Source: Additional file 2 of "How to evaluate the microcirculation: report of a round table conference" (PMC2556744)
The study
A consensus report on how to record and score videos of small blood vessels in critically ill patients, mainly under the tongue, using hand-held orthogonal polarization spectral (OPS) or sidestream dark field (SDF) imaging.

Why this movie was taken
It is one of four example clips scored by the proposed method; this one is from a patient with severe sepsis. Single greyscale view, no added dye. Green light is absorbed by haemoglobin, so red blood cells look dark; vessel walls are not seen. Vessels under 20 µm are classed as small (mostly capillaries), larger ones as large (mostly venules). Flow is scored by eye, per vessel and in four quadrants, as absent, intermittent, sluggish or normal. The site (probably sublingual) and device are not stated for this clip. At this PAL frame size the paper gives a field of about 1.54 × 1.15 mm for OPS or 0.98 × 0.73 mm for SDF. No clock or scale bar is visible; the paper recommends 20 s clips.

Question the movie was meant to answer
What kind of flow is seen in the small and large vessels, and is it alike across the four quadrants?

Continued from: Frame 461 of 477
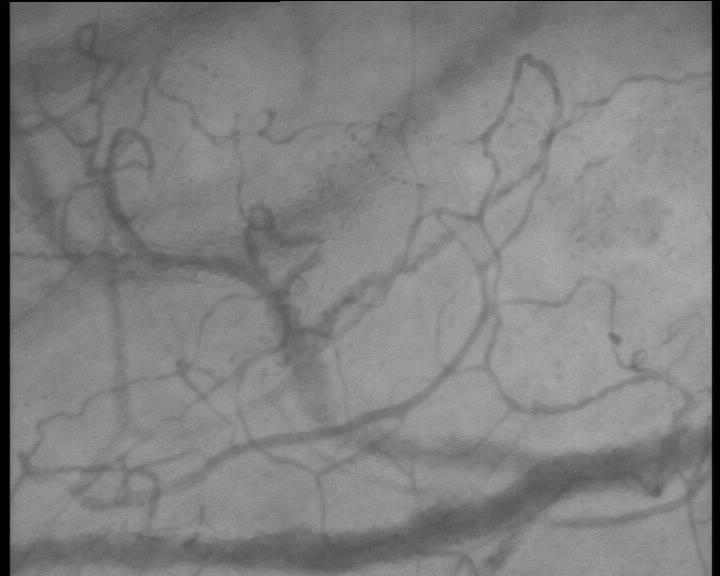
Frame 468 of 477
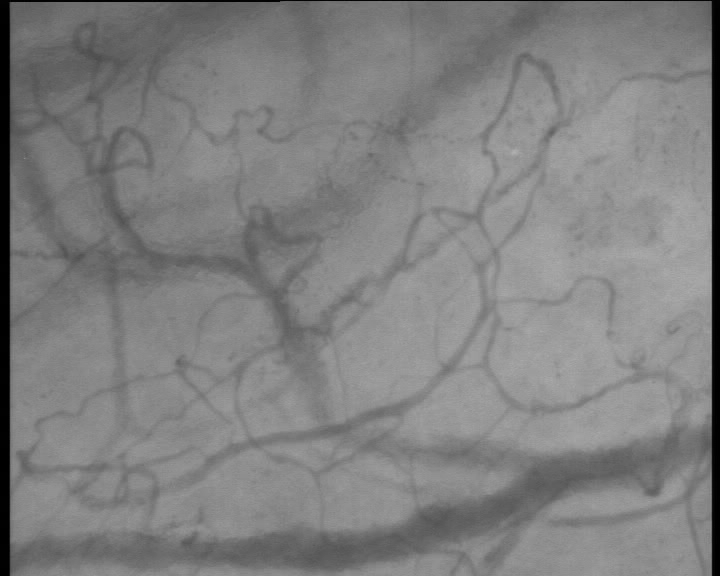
The winding capillary carries red cells away from the feeding junction and toward its terminal coil, and its flow is brisk. A plasma gap appeared before its arch, next on the descending limb, then at the dense spot, while the column refilled behind it, all within about 0.1 s (at PAL speed). The gap moved at roughly 1.8 to 2.8 mm/s, in the fast part of the heartbeat. The dense spot nearly vanished as the gap arrived, so it is a bend crowded with cells, not a fixed plug.

The direction fits a supply vessel: the long curved vessel, probably an arteriole, brings blood to the junction, and the winding capillary is one of the branches it feeds.

Elsewhere, the tall loop's outward branch opened a gap close to the loop, while the link over the deep vessel regained scattered cells that move away from the loop. In the neighbouring fine capillary, a single cell still holds its place. Brisk and cell-poor capillaries thus coexist only a short distance apart.

The large venule stays filled and flowing toward its wider end, with no sign of a standstill.

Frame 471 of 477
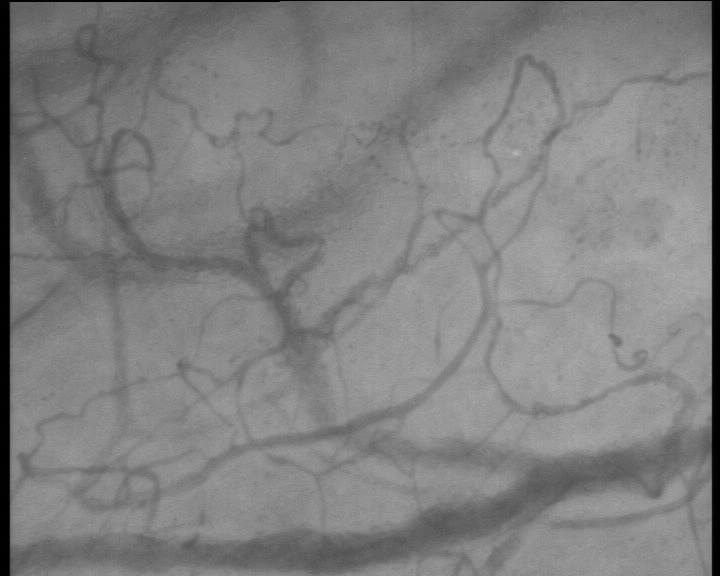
The winding capillary is refilling behind the plasma gap, and its cells are slowing with the heartbeat. They reached the dense bend first, then the segment beyond it, then the whole coil, all within about 0.12 s (at PAL speed). This front advanced at roughly 0.9 to 1.3 mm/s, about half the speed of the gap before it. Both values can be right: the gap passed near the peak of the pulse, while the front arrived as the network approached its next slow phase.

In the tall loop's outward branch, the gap moved away from the loop at about 2 to 3 mm/s and passed out of view, so red cells leave the loop by this route. Inside the curve of the feeding arteriole, a short clump in a fine capillary travelled toward that vessel at over 1 mm/s. It may pass beneath it to a cross-link rather than join it, since the arteriole flows the other way.

Over the deep vessel, the link lost some of its cells, and a single cell in the neighbouring capillary did not move. The dotted vessel's short streak stays near the large venule. Near-stalled and brisk capillaries therefore coexist.

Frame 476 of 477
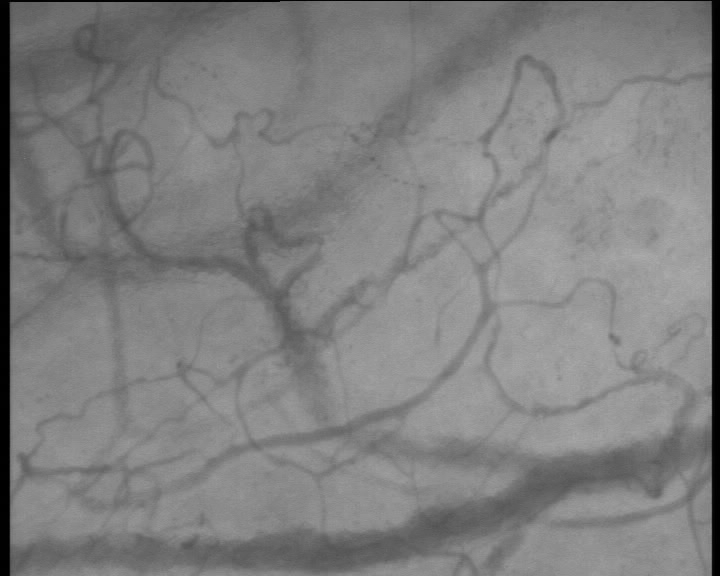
Cell supply stays mismatched between small vessels as the clip ends, though the pulse still reaches most of them. The network passed through one more slow phase, with columns beaded together, and then began to smooth. The small loop at the far end of the feeding arteriole lost part of its column late, probably as a plasma gap passed.

The winding capillary stays filled to its dense bend while the segment beyond and the coil pale, so another gap has probably moved on toward the coil. The tall loop's return limb turned clumpier at the slow phase, as slower cells would make it look.

Over the deep vessel, well-separated single cells barely advance, one of them in the same place for over 2 s (at PAL speed), so flow there is very slow or stopped. In the dotted vessel, the clumps have merged into one short mass, which has shifted only slightly toward the large venule.

Small-vessel flow thus ranges from near-stalled to brisk, with brisk vessels in the majority. The large venule flows continuously toward its wider end. This clip alone cannot tie the slow vessels, or the bright bodies rolling on venule walls, to sepsis.

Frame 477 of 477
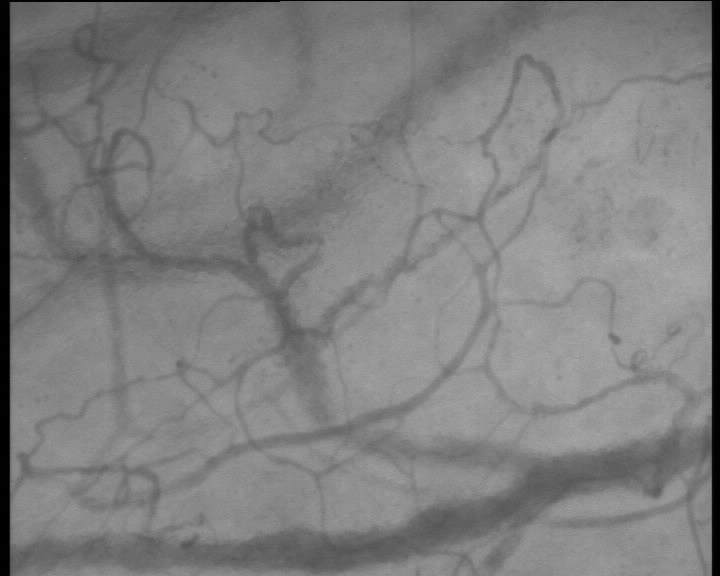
Red cells have returned to the small loop at the feeding arteriole's far end, so its loss was a passing plasma gap and the loop is perfused. The short cross-link between the arteriole's curve and the tributary also filled, showing that red cells can pass between these vessels.

Supply remains discontinuous elsewhere. The fine arching capillary, which drains into the branching venule, gained a column in its upper part but lost cells near the dense spot at its other end. The fine capillary inside the arteriole's curve went from a clump to a longer, fainter train, while the winding capillary paled near its feeding junction. Such changes fit one 0.04 s step (at PAL speed): cells in the brisk capillaries move 50 to 100 µm in that time, enough to bring a gap in or carry one away.

Over the deep vessel the single cells have not moved, and the dotted vessel still looks near-stalled. Most small vessels therefore flow continuously with the pulse, a few are slow, reversing or near-stalled, and the large venule keeps flowing.

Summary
Blood enters this mucosal network along a curved vessel, probably an arteriole, that divides into the winding capillary, a tributary and the way to the tall loop. The branching venule and the large venule collect it. Haemoglobin makes red cells visible; plasma and white cells appear pale. Over about 19 s (at PAL speed), nearly all vessels sped up and slowed together every 0.54 s, about 110 times a minute, very probably the heartbeat. Most brief gaps were plasma passing in moving blood. One surge, due near 11.3 s, was weak or missing: flow slowed almost everywhere until 11.9 s, then resumed in rhythm. Bright bodies, probably leukocytes, crept along the tributary, the branching venule and the loop's return limb at tens of micrometres per second while red cells passed at about 1 mm/s. The link over the deep vessel repeatedly reversed. The dotted vessel's two clumps crept toward the large venule at about 1 to 5 µm/s and merged by 17 s.

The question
The movie largely answers this. Most small vessels flow continuously and briskly, at about 0.5 to 2 mm/s on average, with speed changing roughly threefold in each beat. Exceptions are the near-stalled dotted vessel, the reversing link, and slow single-file capillaries over the deep vessel, where one cell stayed in place for over 2 s. Brisk small vessels lie in all four quadrants: the crossing capillary (lower left), the loop's outward branch (upper right), the winding capillary (lower right) and the capillary running down to the branching venule (upper left). The predominant small-vessel flow therefore looks normal in each quadrant. The dotted vessel is in the lower left, and the link and slow capillaries are mainly in the upper right. The large venule is continuously perfused toward its wider end; bodies near its wall move at about 0.1 to 0.4 mm/s, but its core is too evenly filled to time. Formal scores still need counting every vessel by eye. A high quadrant score can hide single failing capillaries.

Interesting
1. Leukocytes probably roll on venule walls. At least ten slow bright tracks cross the tributary, and a body stood in the loop's return limb for almost 1 s (frames 434–457). In other work, septic patients had more rolling leukocytes than uninfected controls, who also had some (PMC6164176), so this clip cannot name the cause. Confidence is high for slow bright bodies and moderate to high for leukocytes. Labelled white cells would settle it.

2. One heartbeat seems to have delivered little blood. Slow phases at frames 270 and 296 are two normal intervals apart, and all other intervals are 12 to 14 frames. Confidence is high for the shared pause and moderate for a premature or weak beat. A simultaneous ECG and arterial pressure trace would test this.

3. The link over the deep vessel changes direction (frames 138–159, 235–248, 326–340) while its neighbours do not. It may bridge two points of nearly equal pressure. Confidence is high for reversal and low for its cause; a passing white cell or changing arteriolar tone could also shift the balance. Counting cells per second in every branch, in longer recordings, would separate these.

